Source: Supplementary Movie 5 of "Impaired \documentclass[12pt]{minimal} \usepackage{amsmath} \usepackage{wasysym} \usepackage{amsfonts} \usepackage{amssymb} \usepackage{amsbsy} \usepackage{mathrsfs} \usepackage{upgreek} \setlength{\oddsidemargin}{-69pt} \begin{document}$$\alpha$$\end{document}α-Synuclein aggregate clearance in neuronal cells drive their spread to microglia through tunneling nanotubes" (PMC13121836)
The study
The authors expose human neuronal (SH-SY5Y) and microglial (HMC3) cell lines to fluorescent pre-formed fibrils of alpha-synuclein (α-Syn) and compare how lysosomes and autophagy respond in the two cell types.

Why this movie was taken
It belongs to a set of six that track single lysosomes in control cells and in cells given 500 nM α-Syn for 16 h. This one is headed as treated HMC3 cells and follows a lysosome associated with an aggregate (the caption also says "neuronal", probably a slip). Live spinning-disk confocal, 100x objective. Left panel: LysoTracker Green, which labels acidic lysosomes, in inverted gray (dark = signal). Right panel: α-Syn fibrils carrying Alexa Fluor 568, in red on black. The panels differ in height and are slightly offset. Circles and lines (red at left, white at right) are the tracking overlay for particle 1. 80 frames; the printed clock runs 00:00:00 to 00:01:19, about 1 s per frame, but the methods give 1.537 s per frame (about 2 min in all). No scale bar is visible.

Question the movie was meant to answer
How does a lysosome associated with an α-Syn aggregate move over time in a microglial cell?

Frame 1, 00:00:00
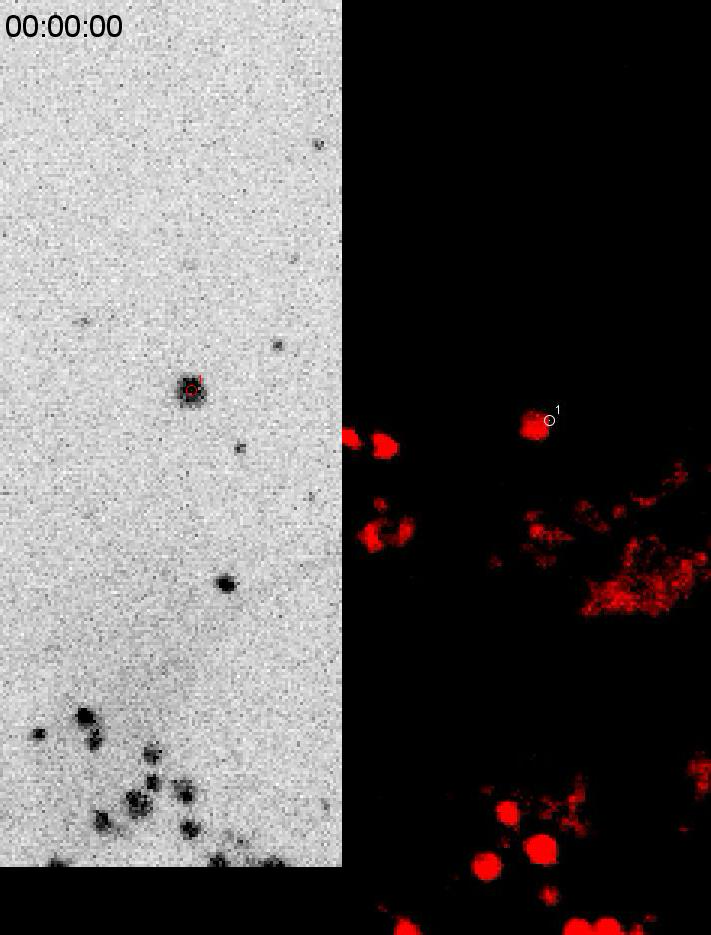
HMC3 microglia take in α-Syn fibrils by endocytosis and deliver them to lysosomes, where proton pumps keep the lumen acidic and hydrolases attempt to digest the cargo; in primary microglia, internalized fibrils disappear with a half-life of about 6 h [PMC12758206]. From other work, dynein carries lysosomes along microtubules toward the cell centre and kinesins carry them outward [PMC9452499], with pauses and reversals between runs; this traffic helps lysosomes meet endosomes and autophagosomes. The movie tests how one lysosome moves when it is associated with a fibril aggregate that may resist digestion.

After 16 h of exposure, the cell holds many acidic lysosomes. Most gather in a group well away from lysosome 1, perhaps nearer the nucleus, although neither nucleus nor cell edge is labelled. Lysosome 1 sits apart from that group and is larger than the faint puncta around it. It still retains LysoTracker, so it has not lost its acidity. A compact α-Syn deposit overlaps it but sits off-centre by nearly half its diameter, even after allowing for the panels' slightly different magnification. That fits fibrils inside the lysosome imaged a moment apart, but docking against it is also possible. Other α-Syn, including a broad granular patch, has no matching acidic body; it may be on the cell surface, outside the cell or in less acidic endosomes. One frame cannot show whether lysosome 1 is moving.

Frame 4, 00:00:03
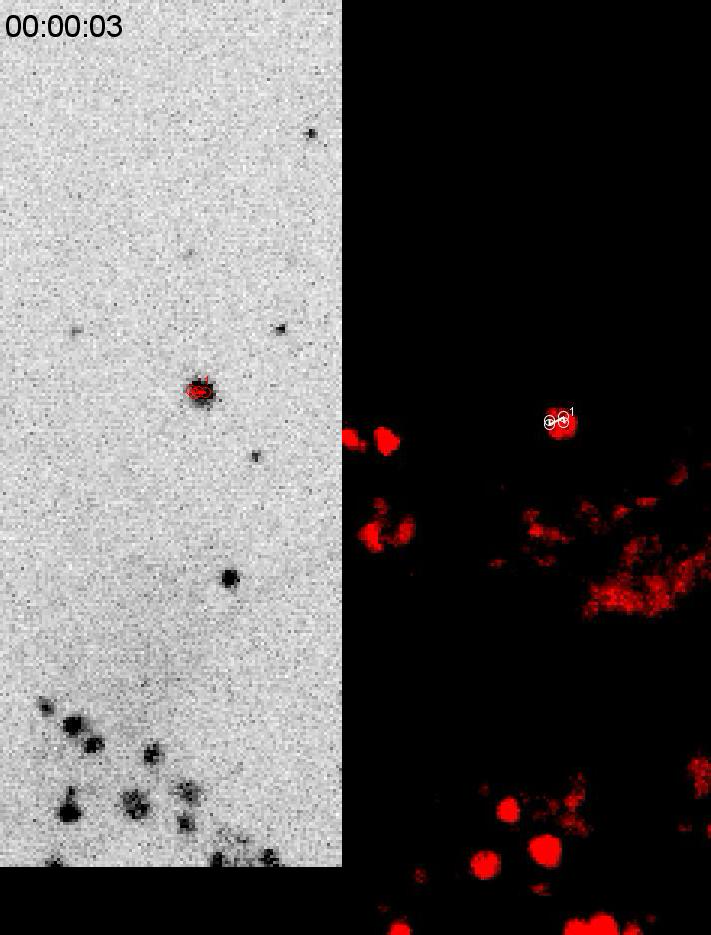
Lysosome 1 makes a short sideways move, roughly a third of its own diameter and mostly in one step, neither toward nor away from the lysosome group. Its α-Syn deposit moves the same way, which strengthens the case for physical association. The deposit covers more ground, however, and ends better centred on the acidic body. It may have shifted within or against the lysosome, but sequential imaging of the two channels could produce some of this mismatch.

Neighbouring lysosomes move in different directions, which rules out whole-field drift as the main cause. Near the group, one small lysosome passes beside a larger one and another shifts sideways farther than lysosome 1; a small one within the group disappears, through loss of focus or possibly joining a neighbour. Microtubule motors probably drive the larger moves, though a single small step cannot separate this from cytoplasmic jostling. The broad α-Syn patch and the deposits beside it stay largely in place, consistent with fibrils outside the moving lysosomes.

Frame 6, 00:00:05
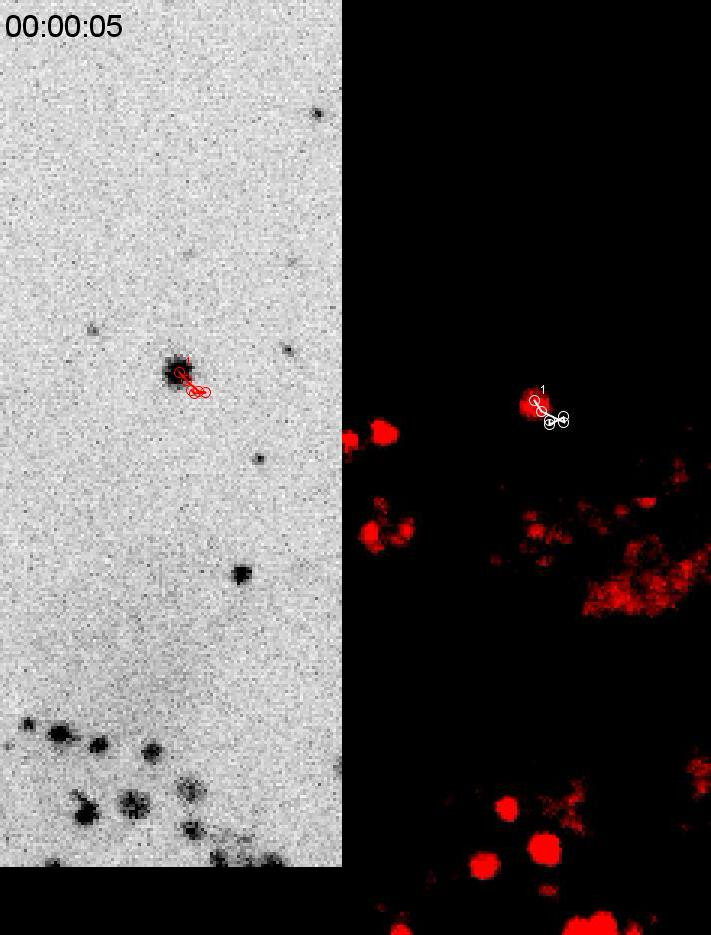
Lysosome 1 now makes a directed run. It advances about one diameter in two successive steps along nearly the same diagonal, away from the lysosome group. That persistence fits motor transport along a microtubule better than jostling, probably by kinesin if the group is perinuclear. It stays acidic and carries its α-Syn with it, so the load does not prevent transport. The deposit lags by about half a diameter at the first step and realigns by the second; this weakens the earlier suggestion of sliding within the lysosome and favours an imaging delay, though a loosely docked aggregate is not excluded.

Within the group, three large acidic bodies match compact α-Syn deposits once the panels' different magnification is allowed for, and all three barely move. Several neighbours without clear α-Syn travel farther, in differing directions. Load alone therefore does not set mobility here; local crowding, tethering or motor engagement may also matter.

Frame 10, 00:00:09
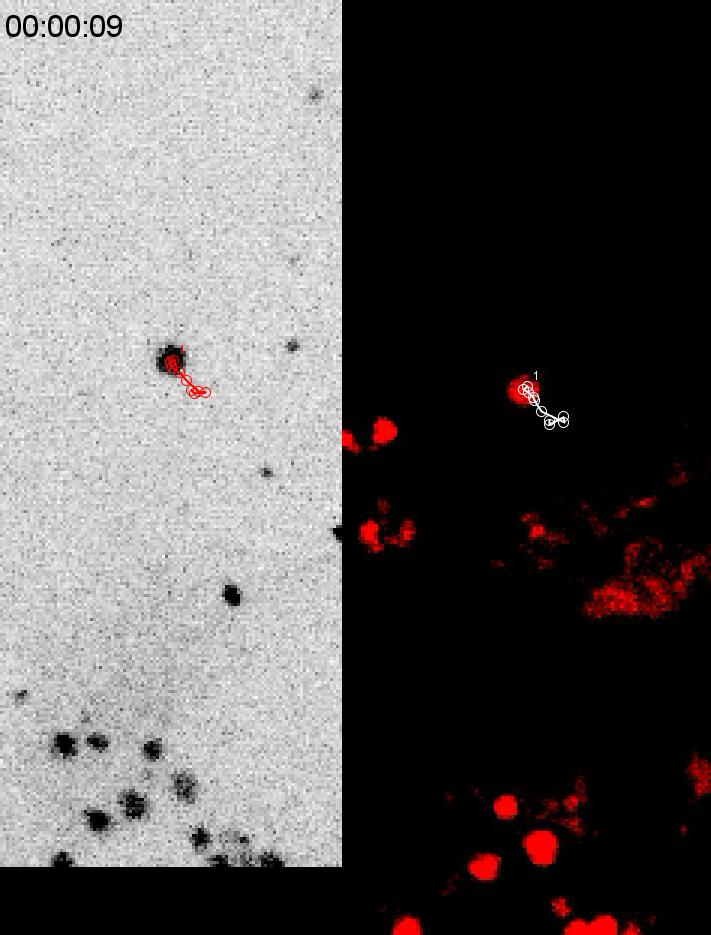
Lysosome 1 ends its fast run and slows to a creep. It covers only about half its diameter over this longer interval, still away from the group and with no reversal. Its motors have probably partly disengaged, met opposing dynein or reached an obstacle; the frames cannot say which. Its α-Syn deposit now stays centred on the acidic body, which favours fibrils carried inside or firmly attached. Because it ran with the same deposit moments earlier, load alone does not explain the slowing.

The lone lysosome between lysosome 1 and the group stays nearly still, then jumps more than its own diameter toward the group within the last second, as expected when a motor engages. No α-Syn deposit follows it. Within the group, the three α-Syn-bearing lysosomes remain nearly stationary, but another at the group's lower edge shifts together with its deposit. A nearby lysosome loses its short projection as it moves sideways; this could be a retracting tubule, or a small docked lysosome fusing or leaving focus.

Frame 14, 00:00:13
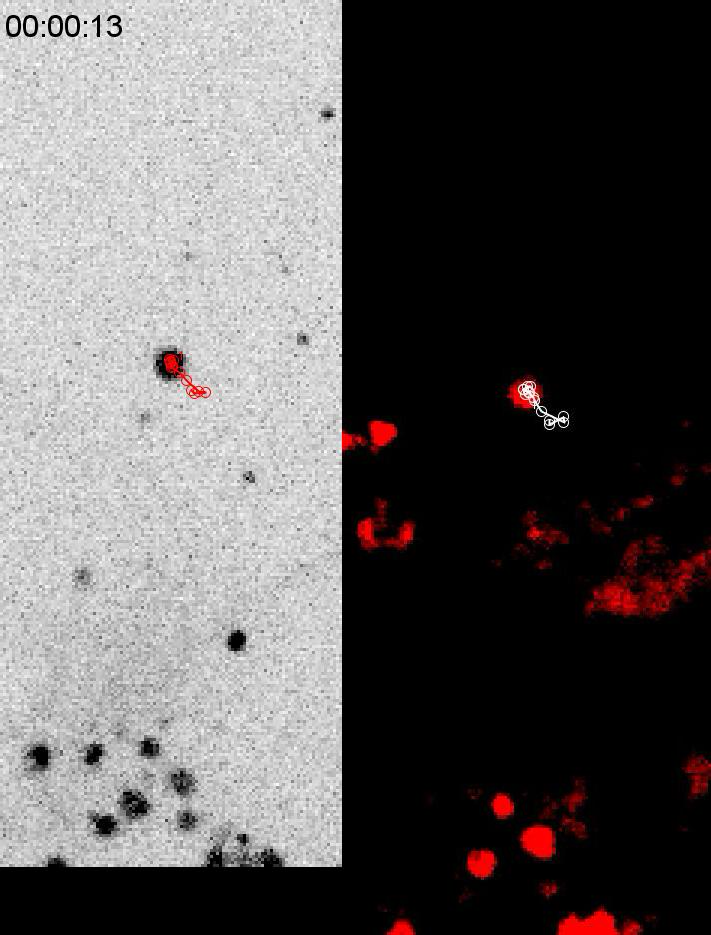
Lysosome 1 has now paused. It jitters by a small fraction of its diameter with no net advance, and its α-Syn stays centred on it. It still holds LysoTracker, so the stop does not reflect lost acidity; it is probably tethered or held by opposing motors.

Transport elsewhere continues. The lone lysosome jumps about one diameter toward the group, rests, then creeps on, for about two diameters in all. A faint small vesicle runs quickly outward from the group, though I cannot be sure which earlier one it was. Another appears near lysosome 1 and approaches without contact, perhaps after entering focus.

A dim α-Syn deposit at the group's lower edge travels inward with its lysosome by about one diameter, showing again that loaded lysosomes can move, while the three brighter ones barely shift. Two lysosomes without clear α-Syn nearly touch and then separate, so they did not fully fuse; a brief kiss-and-run exchange is possible but unproven.

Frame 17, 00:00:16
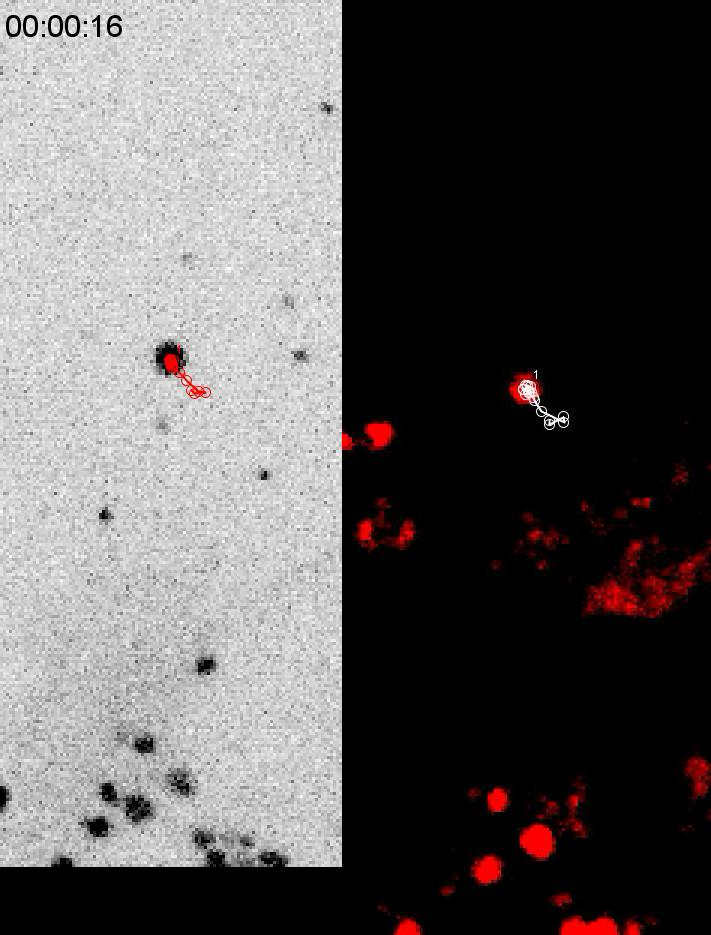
Lysosome 1 stays paused, drifting by at most about a third of its diameter with α-Syn still overlapping it. The persistent stop fits tethering or balanced motors, since transport elsewhere carries on. The lone lysosome continues toward the group in shrinking steps, about two diameters in all, and almost halts by the end. A small acidic vesicle first shifts toward the group, then reverses and runs outward with growing steps, as expected if opposing motors take turns, assuming it is the same vesicle throughout.

The lysosome with the dim α-Syn deposit also reverses: after its earlier inward move, it jumps about one diameter back toward the group's lower edge, and the deposit moves with it. The three brighter loaded lysosomes barely shift, but a dark one lacking clear α-Syn travels inward and comes to abut one of them. They remain two distinct bodies, the α-Syn in only one, so this is probably contact or docking; fusion is not shown.

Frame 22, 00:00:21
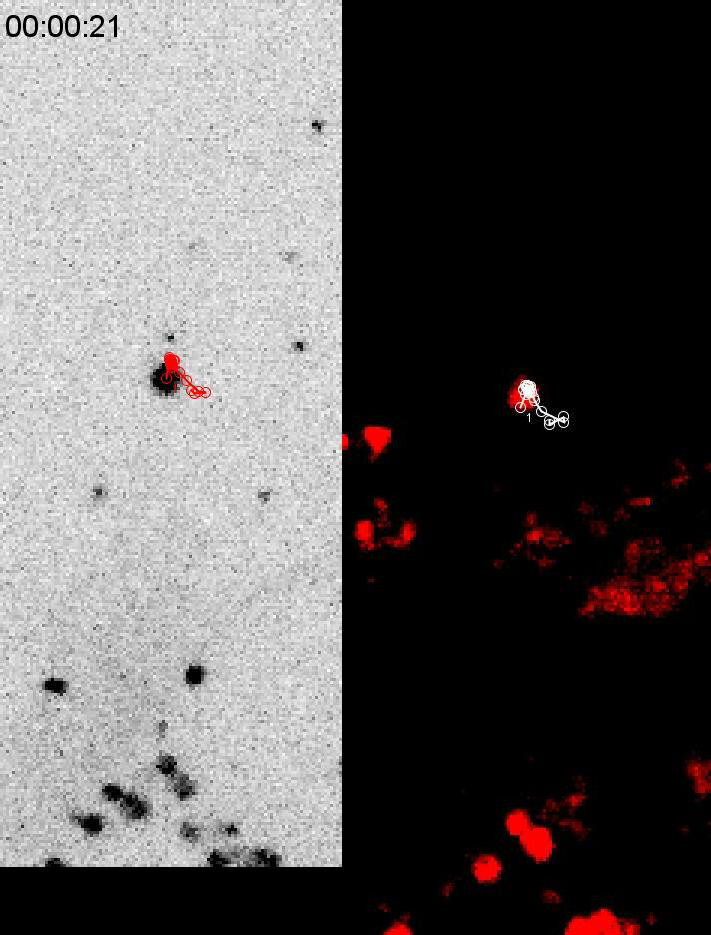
Lysosome 1 breaks its pause and reverses. After several still frames it moves about two-thirds of its diameter back toward the lysosome group in one final step, carrying its α-Syn, which lags slightly as in earlier fast moves. If the group is perinuclear, dynein probably won over kinesin or a tether gave way. Just beforehand, a small acidic vesicle approaches from the group side, reaches lysosome 1 and disappears against it; a similar one then appears on the far side. It probably slipped past, but transient docking, or fusion followed by budding of a new vesicle, is possible.

One of the three bright α-Syn-bearing lysosomes is no longer stationary: it creeps inward steadily by more than one diameter until it abuts another loaded lysosome. Both bodies and deposits remain distinguishable, so this shows contact, not fusion, and its earlier immobility was a pause rather than a fixed effect of load. A dark acidic body without clear α-Syn suddenly appears beside the group; it moved rapidly or entered focus.

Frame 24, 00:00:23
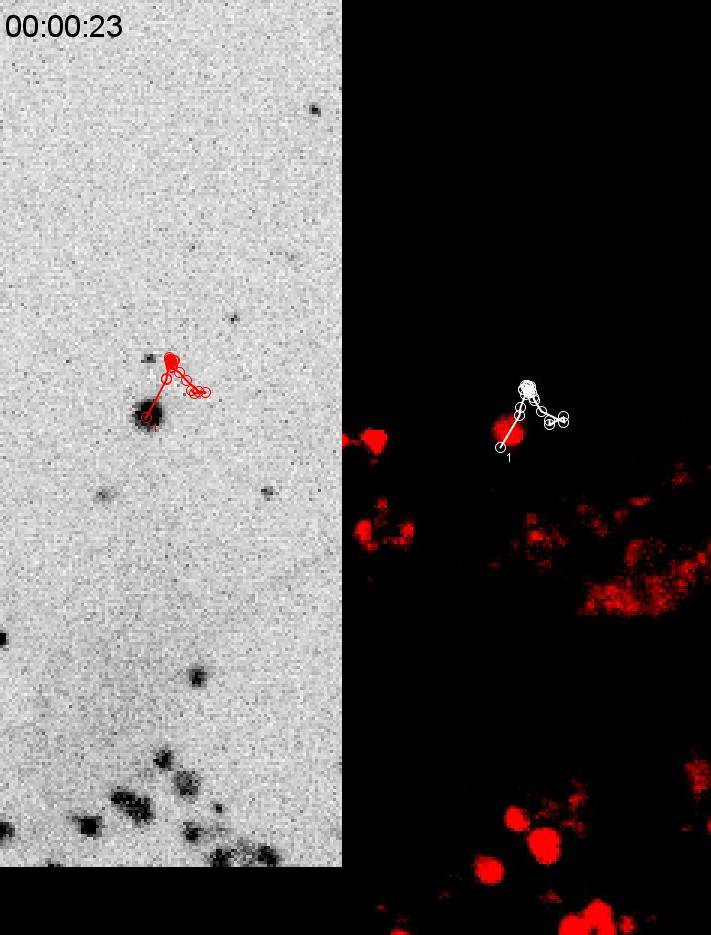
Lysosome 1 turns its reversal into a directed run toward the group. It first creeps, then covers more than its own diameter in one step, probably because dynein now dominates, if the group is perinuclear. Its return path diverges from its outward path, so it may have switched microtubules. The α-Syn deposit is well centred during the slow step and lags by about half a diameter in the fast one, again favouring an imaging delay over slippage. A small acidic vesicle, probably the one that appeared on its far side, trails it in nearly the same direction, perhaps on the same track or loosely tethered.

The two α-Syn-bearing lysosomes that had abutted now move slightly apart, each keeping its deposit, so their contact did not end in full fusion. The dark body beside the group, without matching α-Syn, speeds away to the field's edge, so fast transport probably explains its sudden appearance.

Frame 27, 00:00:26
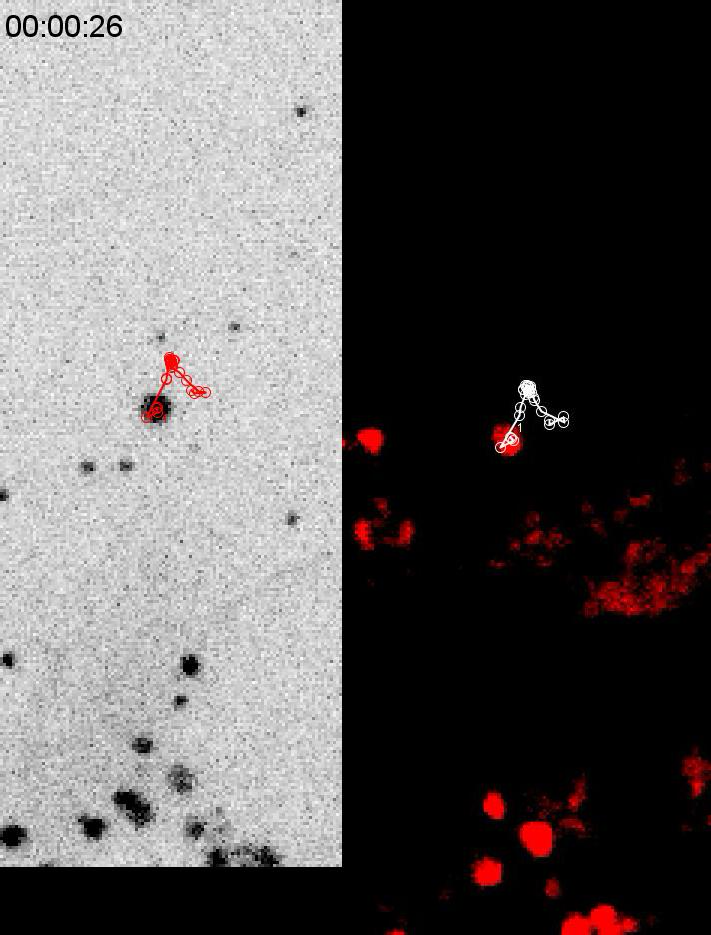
Lysosome 1 ends its inward run. It recoils about a third of its diameter in one step, partly along its own path, then holds almost still. Its motors have probably disengaged, letting a tether or elastic drag pull it back, though a brief outward pull by kinesin would look the same. Its α-Syn deposit reaches the far point only after the acidic body has backed off, then realigns. This one-frame lag after a reversal strengthens the case for imaging delay over slippage.

The small vesicle that trailed lysosome 1 disappears, then a similar one emerges on the group side and probably runs on; passing or brief docking fits, but identity is uncertain. Another small vesicle leaves the group and takes three long outward steps, stopping short of the lone lysosome: persistent motor transport. Of the two separating loaded lysosomes, the smaller creeps outward by about one diameter with its deposit, confirming their contact was transient.

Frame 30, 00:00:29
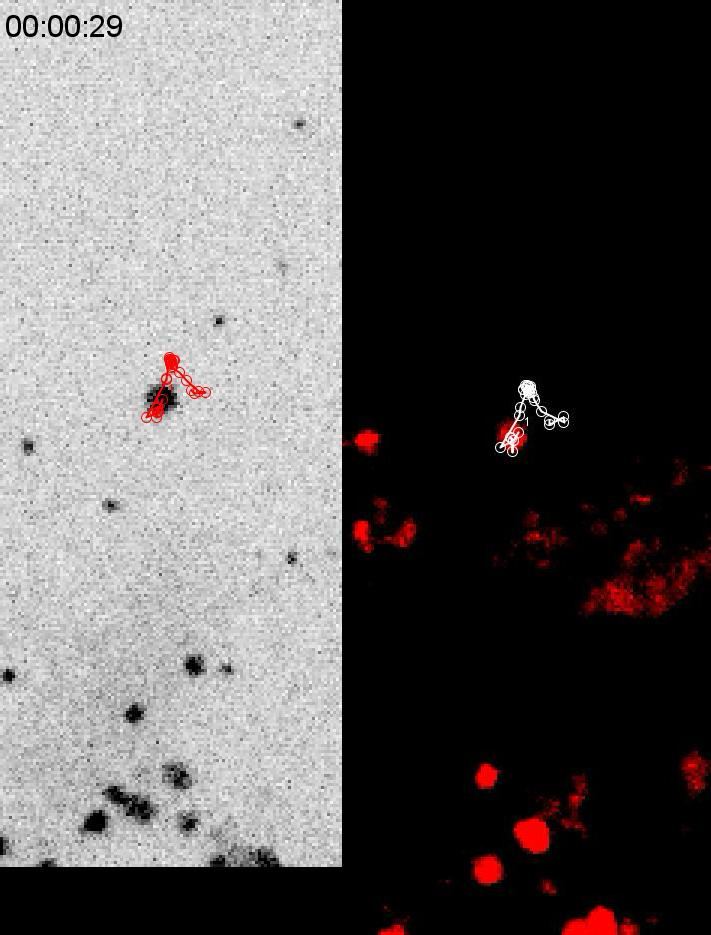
Lysosome 1 now shuttles over short distances. It dips about a third of its diameter toward the group, then makes two similar steps outward, roughly back along its inward path. The repeated reversals fit opposing motors competing on one track, with kinesin gaining if the group is perinuclear; elastic recoil alone explains them less well. Its α-Syn deposit again trails the first outward step and catches up by the second, as an imaging delay would produce.

The smaller of the two separated loaded lysosomes turns its creep into a run, moving more than one diameter outward in growing steps with its α-Syn. A visible load therefore does not prevent sustained transport.

The small vesicle that stopped short of the lone lysosome now touches it, then apparently emerges on another side and moves off. Both remain distinct afterwards, so passing or brief docking fits better than full fusion; content exchange cannot be judged. Another small acidic vesicle moves steadily toward the group, so traffic continues both ways.

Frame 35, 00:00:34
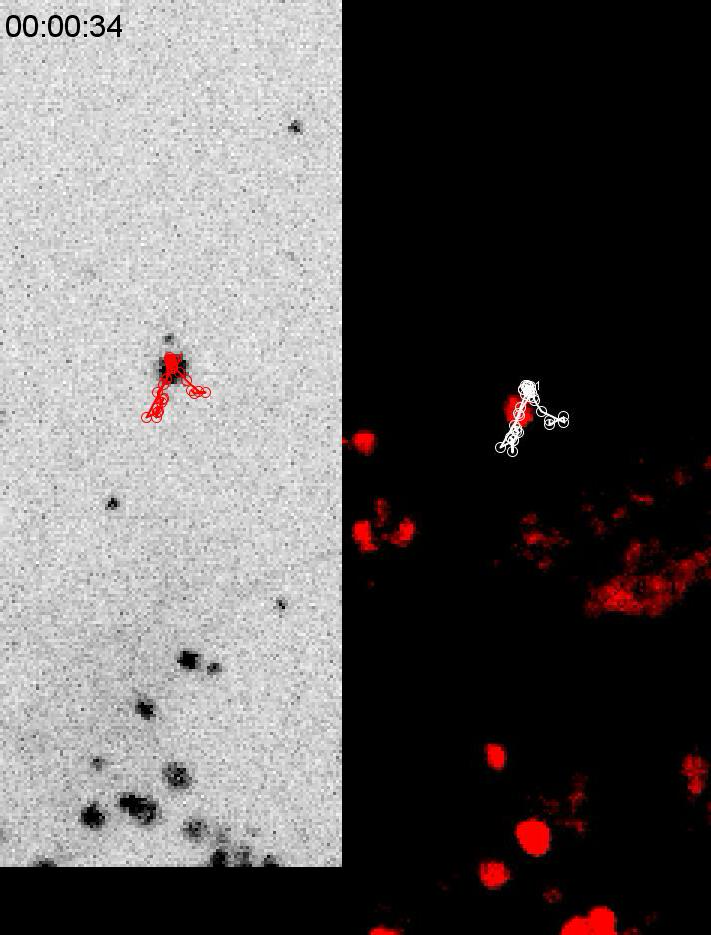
Lysosome 1 ends its shuttling: it holds nearly still, then runs outward by about its own diameter in two growing steps. It retraces its inward path to its earlier pause site, consistent with reuse of the same track, probably with kinesin dominating if the group is perinuclear. Its α-Syn follows but lags in the last step, as in earlier fast moves. A small acidic vesicle appears just beyond it while one farther out disappears; this may be one vesicle moving quickly, and fusion is not shown.

The lone lysosome jumps outward by more than its diameter and returns almost to its starting place in the next frame, as a brief motor pull against a tether might produce. Its small neighbour approaches closely, then separates slightly.

The previously running α-Syn-bearing lysosome slows to an outward creep with its deposit. Meanwhile, a small vesicle without clear α-Syn probably runs from the field edge toward the group, fast and then slower, and another continues inward. Traffic therefore stays bidirectional.

